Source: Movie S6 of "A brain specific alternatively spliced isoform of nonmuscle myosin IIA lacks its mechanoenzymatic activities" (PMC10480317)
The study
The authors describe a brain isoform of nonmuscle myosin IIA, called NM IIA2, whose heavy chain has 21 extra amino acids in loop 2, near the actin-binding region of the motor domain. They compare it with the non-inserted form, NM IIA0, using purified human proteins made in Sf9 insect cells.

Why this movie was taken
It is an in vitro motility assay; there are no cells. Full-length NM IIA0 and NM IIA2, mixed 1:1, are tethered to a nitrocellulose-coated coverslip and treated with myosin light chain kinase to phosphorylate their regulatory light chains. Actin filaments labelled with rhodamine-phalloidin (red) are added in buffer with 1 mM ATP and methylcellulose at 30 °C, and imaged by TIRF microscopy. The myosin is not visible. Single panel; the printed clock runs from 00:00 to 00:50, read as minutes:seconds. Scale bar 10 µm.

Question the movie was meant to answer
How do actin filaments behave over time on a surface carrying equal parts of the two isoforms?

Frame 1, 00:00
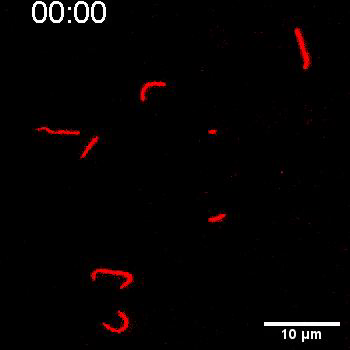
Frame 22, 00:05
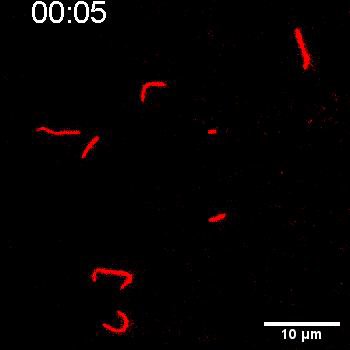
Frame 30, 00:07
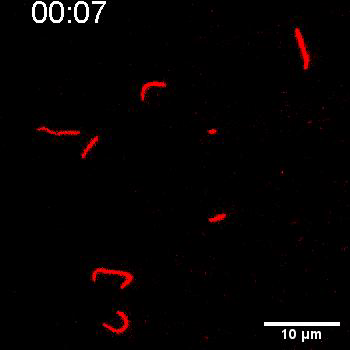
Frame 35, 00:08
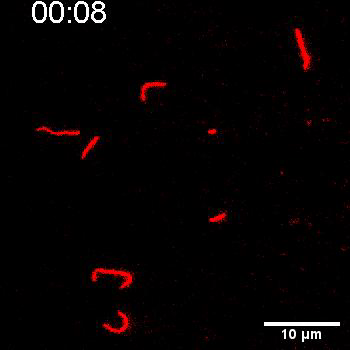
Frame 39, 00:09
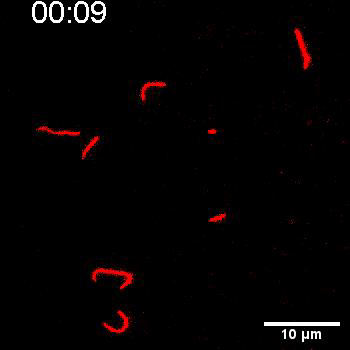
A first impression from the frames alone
Residual creep comes in separate, unsynchronised episodes rather than as one uniform slow glide. Seen: the C-shaped filament's lower end draws in mostly before 00:36. The second-shortest filament stays put until about 00:25, edges about 0.25 µm by about 00:39, then stops. The shortest is still until about 00:30, then creeps about 0.45 µm in nearly the opposite direction. The long straight filament shows no comparable travel, so field drift is a poor explanation. Inference: if NM IIA2 only slowed every cycle evenly, each filament should creep steadily. Waiting followed by creep looks more like a local brake that holds until enough strongly bound heads let go, after which NM IIA0 (or stored strain) moves the actin. The travel is only a few pixels, so the episodes need sub-pixel confirmation.

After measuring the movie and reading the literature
Slowed actin filaments move in separate bouts
On a surface carrying equal parts of a working and an inactive myosin, two of eight actin filaments clearly creep less than half a micrometre in bouts that start or stop at different times, but some filaments also stall on the working myosin alone, so the bouts do not show that the inactive form is the brake.

Actin filaments on a 1:1 bed of active NM IIA0 and inactive NM IIA2 hardly move. The first reader saw the remaining movement as separate, unsynchronised bouts. That is clear for two of eight filaments, and for two of the three the reader named.

First, what counts against a braking mechanism. On NM IIA0 alone, 2 of 13 tracked filaments are nearly stationary, so pausing does not need the inserted isoform. The myosin is invisible, and no ratio, ATP or blebbistatin series exists, so the proposed holder cannot be tested here.

What is seen: the shortest filament, 1.3 µm long, is flat for 30 images (interval 28-32), then slides along its axis at about 20-24 nm per image, both ends together, for about 0.4 µm. Steady glide fits far worse (dBIC 82-95), and simulated steady rods give no false pauses. The C-shaped filament's rear end advances for about 34 images and stops; its upper tip is held for about 21 images, then swings 0.45 µm in about three images and stays. Its centroid alone would pass for steady glide. The second-shortest filament travels about 0.22-0.25 µm, but without the reported clean wait, and a drifting random walk describes it well (p=0.53).

The C's swing suggests a released hold, but a nearby rod's tip also bends by about 0.4-0.5 µm and returns. A free tip can therefore swing on its own, and stored strain is not shown.

Controls: NM IIA2 alone shows 0 of 9 bouts. An injected bout like the shortest filament's would be detected in 9 of 9, a smaller 0.2 µm drift in only 3 of 9. So active NM IIA0 is probably needed for the large bout. HMM IIA2 alone shows 3 of 12 weak departures that disappear with drift correction. The HMM mixture is uneven in 2 of 7 filaments and steadier in others.

Local holding and release is the leading account, but patchy active motors or dead heads would look alike. The paper gives speeds only (Figs 3, 4); Fig. 5 supports coassembly. Its 19.6 nm/s exceeds the net travel here, 1-9 nm per image, for reasons not stated, and the frame interval is given inconsistently.

Intermittent gliding on motile plus tightly bound non-motile myosin is published (PMC5524339). What is left is a thinly sampled new instance. The next test is to track many filaments over labelled NM IIA2 and ask whether holds sit on its spots.

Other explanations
Uniform slowing, steady creep: excluded for the shortest filament (dBIC 82-95; simulation at most 1.7) and the C's ends; not excluded for the second-shortest, the C centroid or most weak movers. About 0.1 as the whole story.
Patchy active motors: a 1.3 µm filament may wait until it reaches active NM IIA0. Fits as well as a brake; about 0.25. Myosin unseen.
Dead or poorly phosphorylated heads as holders: supported by stationary filaments on NM IIA0 alone. Methods incubate with unlabelled actin and ATP, which may block some. Not separable.
Thermal bending or wandering: supported for tips by the rod's reversible swing; fits the second-shortest (p=0.53), C centroid (0.37), hook (0.37), rod borderline (0.05); rejected for the shortest (0/300).
Drift, pixel locking, bleaching: drift under 35 nm, directions differ, intensity constant, simulation gives no false pauses. About 0.02.
Global change such as ATP loss: one filament starts near when another stops; unlikely.

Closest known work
Nearest: PMC5524339 (opened by passages). Almost non-motile, long-bound Dictyostelium G680V myosin mixed with skeletal HMM makes actin move intermittently, with distinct pauses and constant-speed phases; strain stored in pauses is considered there. Same: immobile myosin in a gliding mixture, pause and move. Different: 0.01% mutant, fast skeletal HMM, no sliding above 50%. Left as new: only the instance, a natural NM IIA splice form at 1:1, with two clear filaments and the holder unidentified.
PMC6494787 (opened by passages): ATP-insensitive dead heads obstruct gliding; a rival cause.
PMC12802541 (opened by passages): NM2A+NM2B cofilaments follow the slower paralog's kinetics; NM2B filaments stall on tensed bundles. Different geometry.
PMC12056559 (abstract only): simulated pinned filaments.
PMC10480317 (source, opened): reports speeds only.

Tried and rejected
Drift, pixel locking, repeated frames and bleaching as causes. Median drift correction in S5 rejected: no stationary filament, raw tracks used. Automated tip-step screen across movies: main C tip 728 nm, largest apart from gross tracing jumps in S3 266 and S4 250 nm, S5 300-815 nm but those filaments glide; jumps of 1-3.6 µm are tracing failures, so it is supporting only. Bracket tip tracing failed. Rod tip excursion was first treated as a tracing jump; viewing shows real reversible bending, which weakens the strain-release reading. Wavy filament too noisy (80 nm). BIC for weak movers is inflated by correlated residuals. True seconds cannot be given.

